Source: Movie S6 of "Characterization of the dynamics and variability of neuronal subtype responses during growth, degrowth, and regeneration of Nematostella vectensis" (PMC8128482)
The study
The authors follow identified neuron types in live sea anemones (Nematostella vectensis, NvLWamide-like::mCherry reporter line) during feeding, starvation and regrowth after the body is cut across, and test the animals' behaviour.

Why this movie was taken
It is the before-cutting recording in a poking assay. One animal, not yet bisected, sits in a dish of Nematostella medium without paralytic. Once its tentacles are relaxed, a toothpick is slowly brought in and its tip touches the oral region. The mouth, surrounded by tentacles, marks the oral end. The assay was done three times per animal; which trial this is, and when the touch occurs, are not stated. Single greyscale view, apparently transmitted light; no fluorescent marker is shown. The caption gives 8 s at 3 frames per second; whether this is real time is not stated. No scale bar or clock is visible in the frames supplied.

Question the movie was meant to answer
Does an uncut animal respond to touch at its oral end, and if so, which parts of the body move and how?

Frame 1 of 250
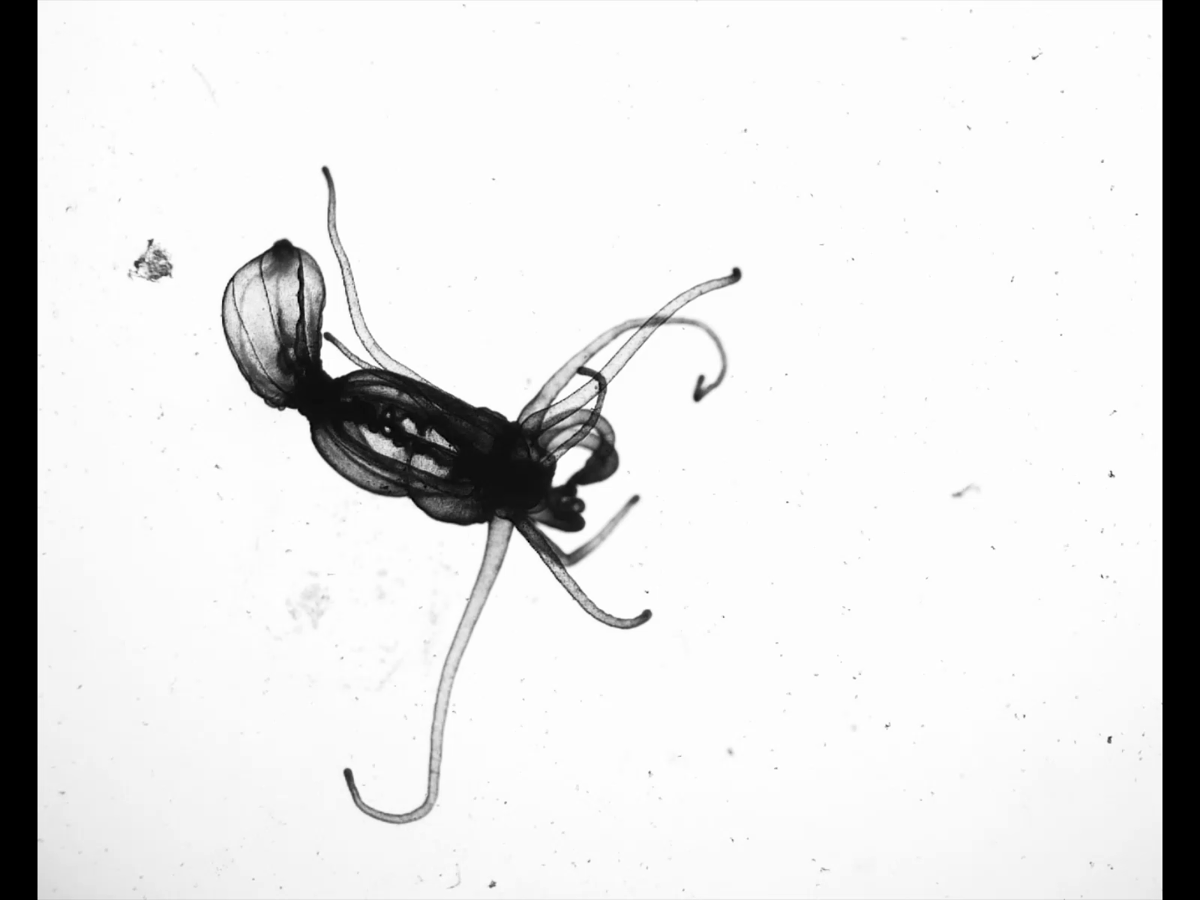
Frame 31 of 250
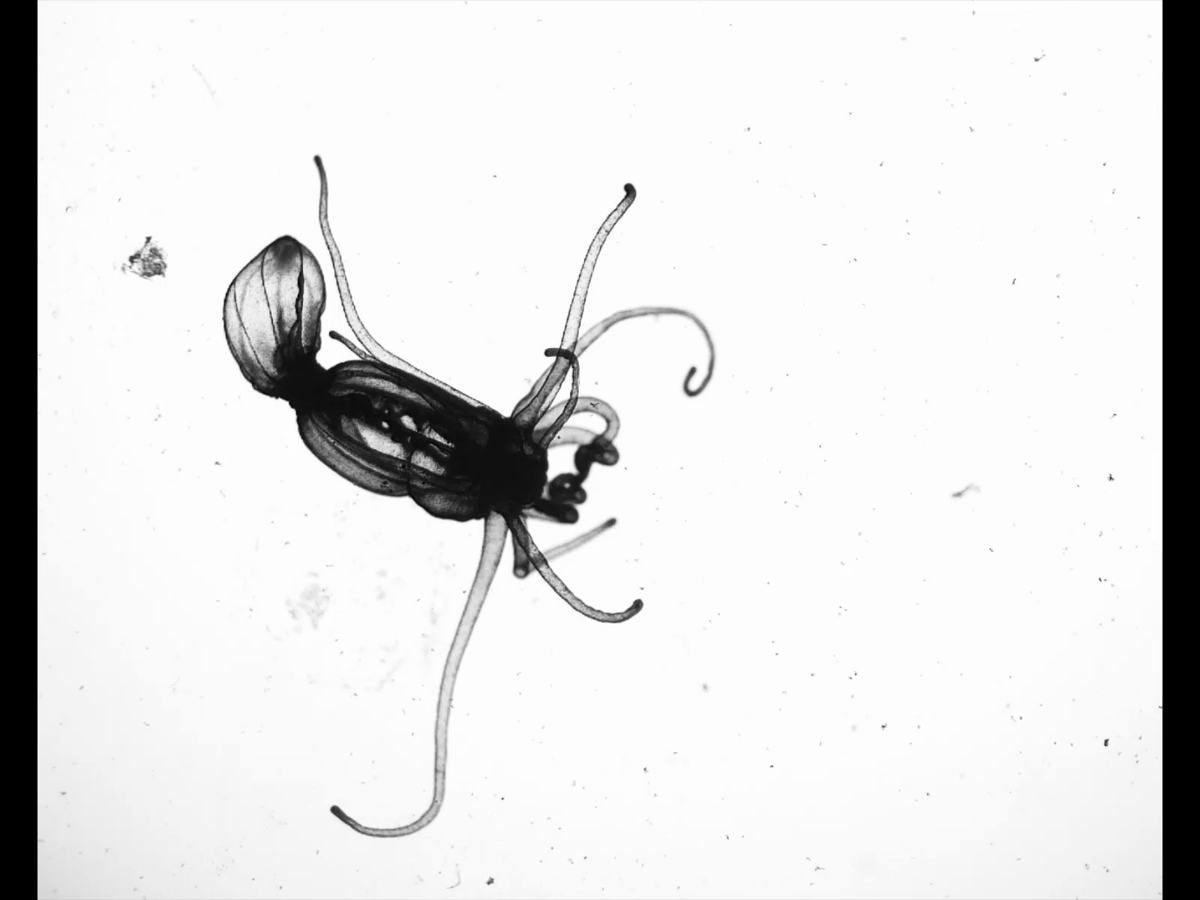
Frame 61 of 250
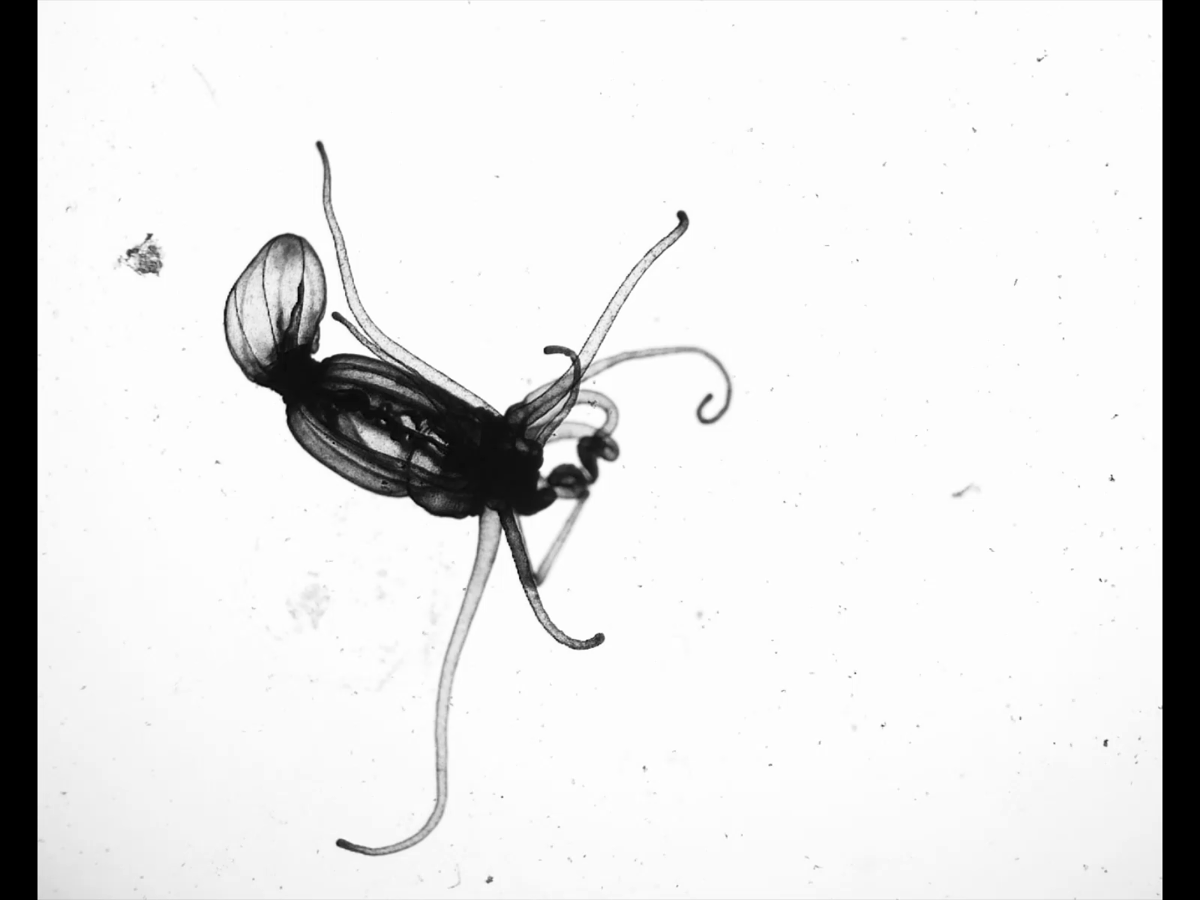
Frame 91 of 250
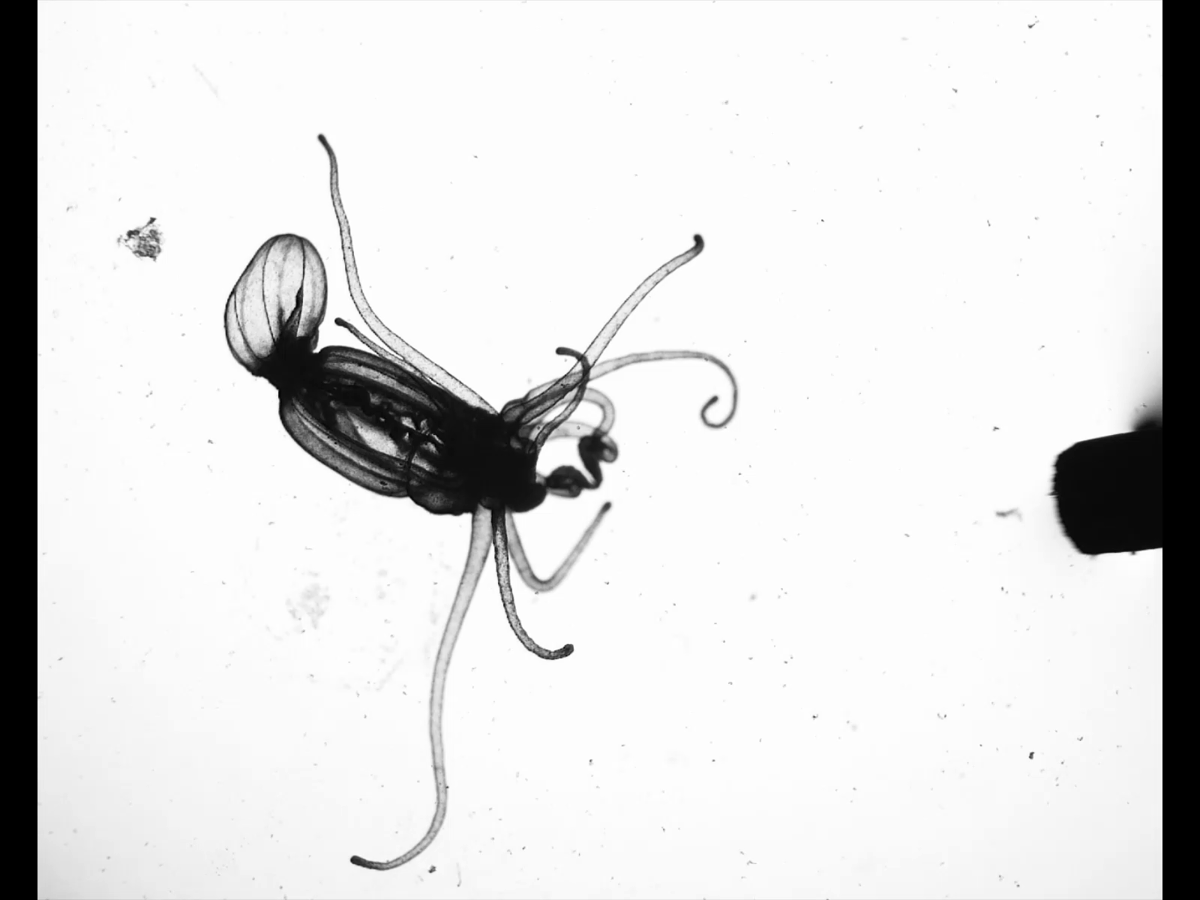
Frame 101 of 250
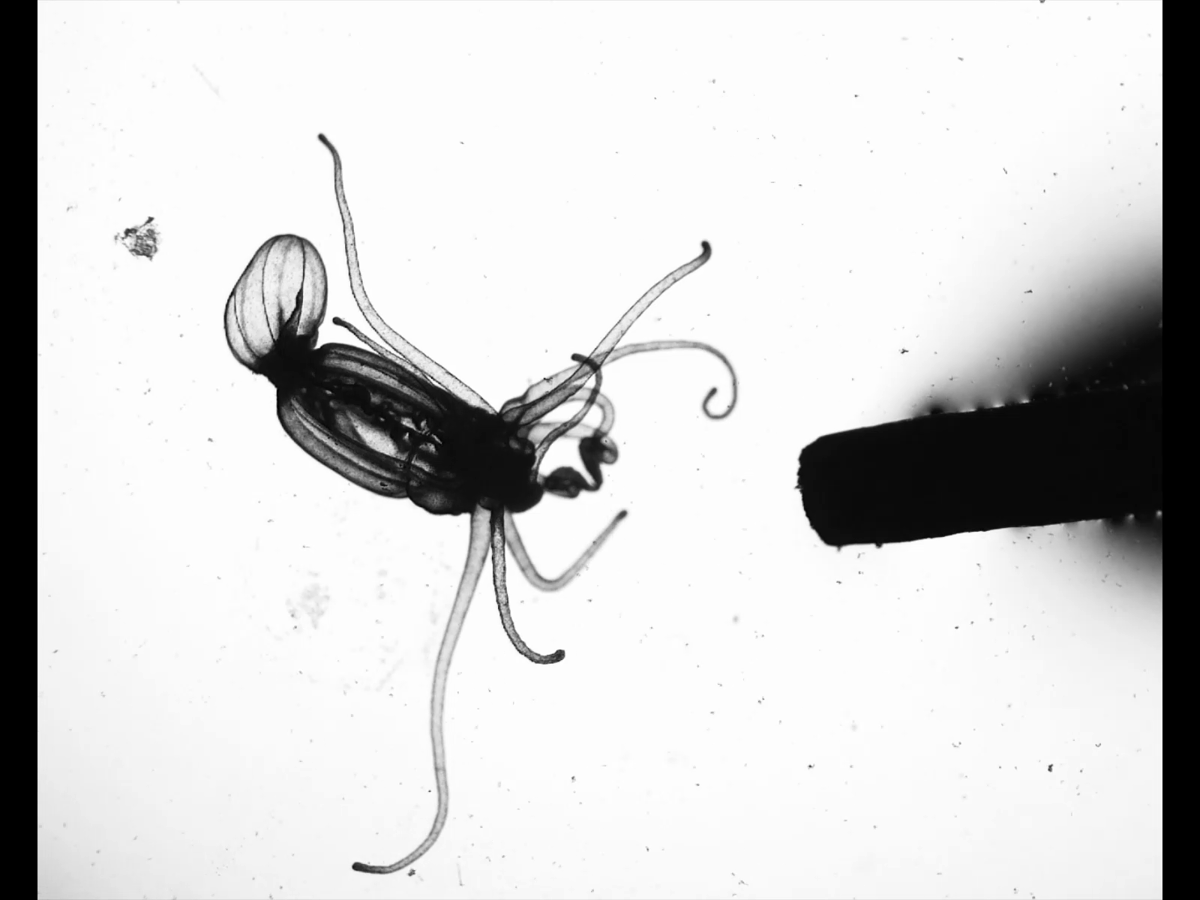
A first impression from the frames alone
A waist already travelling aborally survives the withdrawal, and its pace may rise afterwards. Seen: the waist creeps aborally before the tool arrives. It steps further at frame 121, when the tentacles and column withdraw, then keeps moving to frame 241, when the bulb looks roughly half as long as at frame 1. By eye, progress per picture after frame 161 seems at least equal to, and possibly faster than, that before touch. Established: spontaneous peristaltic waves in this species travel aborally. Inference: withdrawal did not reset or stop the wave. The ring-muscle wave may run on a partly separate local circuit, or on muscle mechanics, and withdrawal pressure may even speed it up.

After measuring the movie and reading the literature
A squeeze wave survives one touch withdrawal
In one recording, a sea anemone that was already passing a ring-shaped squeeze towards its foot was poked at the mouth and pulled in its tentacles, yet the squeeze carried on; its apparent speeding-up afterwards came at least largely from the foot end shortening, not from the squeeze crossing the body wall faster.

What cannot be settled comes first. This is one touch in one animal, with no sham control and no nerve or muscle signal, so cause and circuit are untested.

Nematostella regularly squeezes a ring of its column and sends it towards the foot. In this recording such a ring was on its way when the toothpick came. The file has 25 distinct pictures, 12 of them before the withdrawal.

The first reader was right that the waist was moving and kept moving. It approached the aboral pole at about 2.4-2.6 px per picture before touch and went on to the end. The key test, whether the same wall tissue stays at the waist, was done by tracking wall texture beside it. Before touch, tissue 30 px away moved towards the waist (+1.73±0.30) while the waist moved the other way (-2.62±0.59). After touch the waist still slid over tissue at 3.15±0.32. So a travelling constriction outlasted the withdrawal in this 1 of 1 event; among four poke movies only S6 clearly had one under way.

Two parts fail. The 'step' at frame 121 is mostly the tilted column covering the bulb: the bulb's own edge moved back 3 px, the pole moved out 5 px, and bright area rose 19%. And although the waist later moves faster over the dish (bright-bulb length -2.6, then -3.25, then -4.6), it does not over the tissue (4.35±0.51 before, 3.28±0.48 late). Wall shortening carries it along. Measures disagree in detail: the hidden right notch shows no rise, and the outline neck first slowed after touch.

In S5, unpoked, a similar waist reaches the pole at steady then slowing speed, not measured against tissue. The bulb is larger just after touch in 4 of 4 poke movies, though S2's animal was turned. It then shrinks faster than before in 3 of 4; S1 goes against. In S7 the waist visibly deepens and travels after the poke. Touch might promote a wave, but recoil and wave phase are alternatives.

The paper counts waves and touch responses separately; Fig. 6e-h shows this waist without comment. Acetylcholine is known to contract tentacles without changing peristaltic rate in this species, and Hydra shows different activity for evoked and spontaneous contraction. What is left as new is one wave followed through one touch withdrawal.

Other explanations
1. No travelling wave: the same tissue stays at the waist while the column slides or tilts. Against: measured slip before and after touch. For: explains the outline jump at frame 121, and slip is smaller after touch. 0.1 for the whole finding; about 0.9 for the frame-121 step alone.

2. Touch speeds or triggers the wave. For: bulb shrinkage steeper after touch in 3 of 4 (S6; S2 about -45 to about -230 px² per picture; S7 not shrinking before, about -400 after). Against: S1 about -174 before and about -160 after; tissue-frame speed in S6 does not rise; outline neck slowed just after touch; the bright edge was already quickening before touch; no sham control; wave phase differs. 0.2.

3. Recoil: the swollen bulb just empties back. For: swelling precedes shrinkage in 4 of 4. Against as sole cause: S6 bright area falls below its pre-touch 8863 by frame 201 and reaches 6739, S7 7937 falls to 4742, S2 4357 to 3878. 0.15 as sole cause.

4. Normal acceleration near the pole. Against: in one S5 wave, bulb length over the matching range falls steadily at 19-20 px per picture, then more slowly. S5 is another animal and timescale, measured relative to the pole only. 0.15.

5. Toothpick shove. The tool pushes the oral end at 121, but has drawn back by 131 and left by 141, while motion goes on to 241. 0.05 for the continuing motion.

6. Separate local ring-muscle circuit: cannot be tested here.

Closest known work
Nearest: PMC6825365 (passages opened), Nematostella. Acetylcholine made tentacles contract while the rate of column peristaltic waves was unaltered; waves travel aborally from a pinch-in; nicotine induced and mecamylamine suppressed radial contractions. Same: tentacle contraction and peristalsis are separable in this species. Left as new: touch rather than a drug, the same individual wave followed through a withdrawal, and slip of the waist over tissue measured. That is a small addition from one event.

PMC8324302 (passages opened), Hydra: touch responses rely on oral and aboral networks, with different activity for spontaneous and evoked contraction. Differs: the passages read describe body contractions, not a travelling ring.

PMC4088927 (passages opened), Nematostella: column ring muscle distinct from the longitudinal parietal and retractor muscles. Anatomy only.

PMC8128482 (source, opened): waves and touch responses counted separately.

PMC10396340 and PMC7452734 (Hydra contractions) seen only as search openings. Older anemone physiology was not found in the searches and was not checked, so absence from print is not claimed.

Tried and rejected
Outline-neck jump at frame 121 rejected as a wave step: it tracks the column shoulder over the bulb.
Neck fits at frames 1 and 11 discarded.
Camera drift: the static smudge matched at 0-1 px before the tool and 0 at the end, with -1 to -3 px readings at frames 181-211 and unreliable matches while the tool moved; a first, larger-patch registration gave shifts up to 43 px, put down to moving tentacles or the tool in the patch and not used.
Bright-area segmentation failed in S1 after frame 151 and in S2 at frame 91; those values not used.
Tissue tracking at 45-60 px after touch had low specificity, not used.
Not run: S5 in the tissue frame; sham or untouched controls (none among the poke movies).
Real-time speed not claimed: the capture interval is not stated clearly.

